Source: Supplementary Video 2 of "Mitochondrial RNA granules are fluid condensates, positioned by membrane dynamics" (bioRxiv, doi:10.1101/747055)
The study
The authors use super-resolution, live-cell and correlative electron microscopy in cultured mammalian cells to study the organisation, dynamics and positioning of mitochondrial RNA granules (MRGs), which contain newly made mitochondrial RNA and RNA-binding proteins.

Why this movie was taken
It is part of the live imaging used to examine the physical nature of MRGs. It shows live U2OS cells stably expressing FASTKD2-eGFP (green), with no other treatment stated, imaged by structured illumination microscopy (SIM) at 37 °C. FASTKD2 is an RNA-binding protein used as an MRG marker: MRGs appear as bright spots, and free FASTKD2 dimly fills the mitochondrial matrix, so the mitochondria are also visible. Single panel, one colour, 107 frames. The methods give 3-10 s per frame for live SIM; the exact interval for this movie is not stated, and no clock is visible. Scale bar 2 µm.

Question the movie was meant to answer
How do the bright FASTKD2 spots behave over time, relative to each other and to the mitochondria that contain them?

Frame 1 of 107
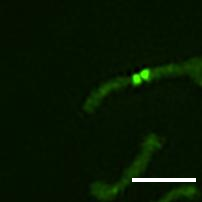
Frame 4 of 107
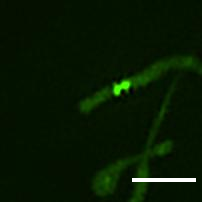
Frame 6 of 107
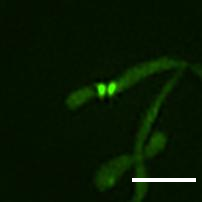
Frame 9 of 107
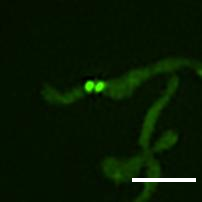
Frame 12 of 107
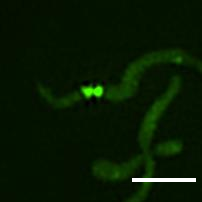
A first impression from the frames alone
A mitochondrion narrows where a second mitochondrion crosses it, and appears to part there. Seen: at frame 1 the neighbour is an unconstricted rod. By frame 4 the thin tubule lies across it and a neck sits at that crossing, between swollen ends. The neck stays within a few tenths of a micrometre of the same place in the cell through about frame 28, while both organelles slide, swell and retract through it. By frames 34-40 one end is a rounded body with no visible link across the crossing, and it is still separate at the end. Established: division sites are often pre-constricted by ER and actin before Drp1 acts. Inference: the crossing may mark, or itself make, a constriction site, either because one tubule presses on the other under tension or because both pass through the same ER or microtubule crossing. Division at a crossing between two mitochondria is not explained by the background. Overlap and SIM halo could exaggerate the neck.

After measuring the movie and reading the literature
Mitochondrion pinched where another crosses, then parts
In one live human cell, a mitochondrion shows a waist within one frame of a second mitochondrion being laid across it, its contents move through that fixed point for about 80-100 seconds, and its two ends then come apart; this is one event, and whether the crossing caused the break is untested.

One event, one cell. The tests that would settle cause (Drp1, ER, outer membrane, z-stacks, and counts at many crossings) cannot be run on these files. The small counts available are not in favour: of two crossings followed in two movies, one parted, and of four partings noticed, three had no visible crossing.

What is seen is nevertheless clear. At frame 1 the neighbour is an uneven rod with no tubule near it. By frame 2 a thin tubule from another mitochondrion lies across it and a waist is present there. The crossing stays within about 0.09 µm SD through frame 28. In frames 6-16 both arms narrow towards it, the left in 8 of 8 usable frames and the right in 11 of 11; the arms at Movie S1's crossing do not, although those tubes are near the resolution limit. In frames 17-28 the left taper is no longer significant. The dim crossing itself is not evidence, since S1's crossing is similarly dim without parting.

Meanwhile the left lobe loses about half its signal and the right doubles, with the sum constant to 3% (r = -0.96). A faint spot nears the crossing on the left and one appears on the right a frame later. I infer that the neighbour was continuous to about frame 26 and slid through a place fixed in the cell. The left signal then stays flat, the bridge weakens unevenly between frames 28 and 40, and the right arm departs without the left body. At about 4 s per frame parting comes some 105-155 s after the tubule arrived.

Why there? The tubule may press on its neighbour; an unlabelled structure may hold both, which would fit the narrowing of the crossing tubule too; or a stretched mitochondrion may have divided near a landmark by chance. Bending in z could still exaggerate the waist. None of these is decided, so the reader's inference stays open.

The source paper does not report it: Supp Fig 7a shows the crossing but marks only the granules, and Figs 2-4 do not address it. The nearest work opened is Helle et al. 2017, where colliding objects thin mitochondria and 60% (n = 23) divide there within 1-5 minutes through Drp1, and fission is proposed to resolve entanglement. What remains new is only the identity of the object, another mitochondrion, in one uncontrolled example. It justifies counting divisions at crossings, and no wider claim.

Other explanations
(a) An unlabelled third structure (ER tubule, actin, microtubule crossing) holds both mitochondria and recruits division machinery; about 35%. For: the vertical tubule also narrows above the node in 21/23 frames. Against: nothing is labelled.
(b) Coincidence: a stretched, sliding mitochondrion in a movie with two further partings away from crossings divided near a landmark; about 30%.
(c) Apparent waist from z-bending plus SIM sectioning or halo; about 20%. For: node intensity is 0.47 of the sum of both tubes, and S1's non-dividing crossing is also non-additive, so node dimness is not evidence. Against: width taper outside the overlap, absent in S1.
(d) Already two pieces at frame 2; about 5%. Against: conserved transfer and probable spot passage.
(e) Transient fusion or partner exchange with the crossing tubule; about 10%, one colour cannot exclude it. Against: constant left+right sum to frame 26.
These are not all mutually exclusive.

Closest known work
Nearest: PMC5679753 (Helle et al., eLife 2017; passages opened). Same: U2OS/COS-7; an object colliding with a mitochondrion thins the matrix, and 60% (n = 23) of such constrictions divide there in 1-5 min versus 4% of non-stimulated mitochondria in 5 min, Drp1-dependent; it proposes that fission resolves collisions and entanglement and speculates about crossing ER tubules. Differs: the object is a bacterium, AFM tip or uneven substrate. Left as new: only that the object here is another mitochondrion, in one uncontrolled example, with matrix signal moving through the waist.
PMC10998583 (tail-autotomy fission, PNAS 2024; passages opened). Same: tensile force on mitochondrial tubules drives DRP1/MFF fission, 82.4% at ER contacts. Differs: pull by motors, no second mitochondrion crossing in the passages read.
Seen only in search results, not opened: PMC9725753, PMC4574297, PMC7478960, PMC3359327.

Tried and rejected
Node dimness as a test of constriction: rejected, S1's non-dividing crossing is also non-additive. Division before frame 6: disfavoured by complementary lobe signals. Segmentation of frames 2-5 discarded (leak into lower tubule and scale bar) and right-arm signal after frame 26 not used (image edge). Saddle measure: not monotonic (0.83 at f34) and unreliable after f42. Late left-arm taper not significant (9/12, p=0.13), and 3 of 23 left-arm frames gave no usable width; frames within a movie are not independent, so p values are descriptive. S1 tubes near the resolution limit make the taper control weak. Mean intensity falls only 23.5 to 22.8 over about frames 1-36, so bleaching is small; no repeated or spliced frames were evident. Enrichment of division at crossings: cannot be tested with two crossings.

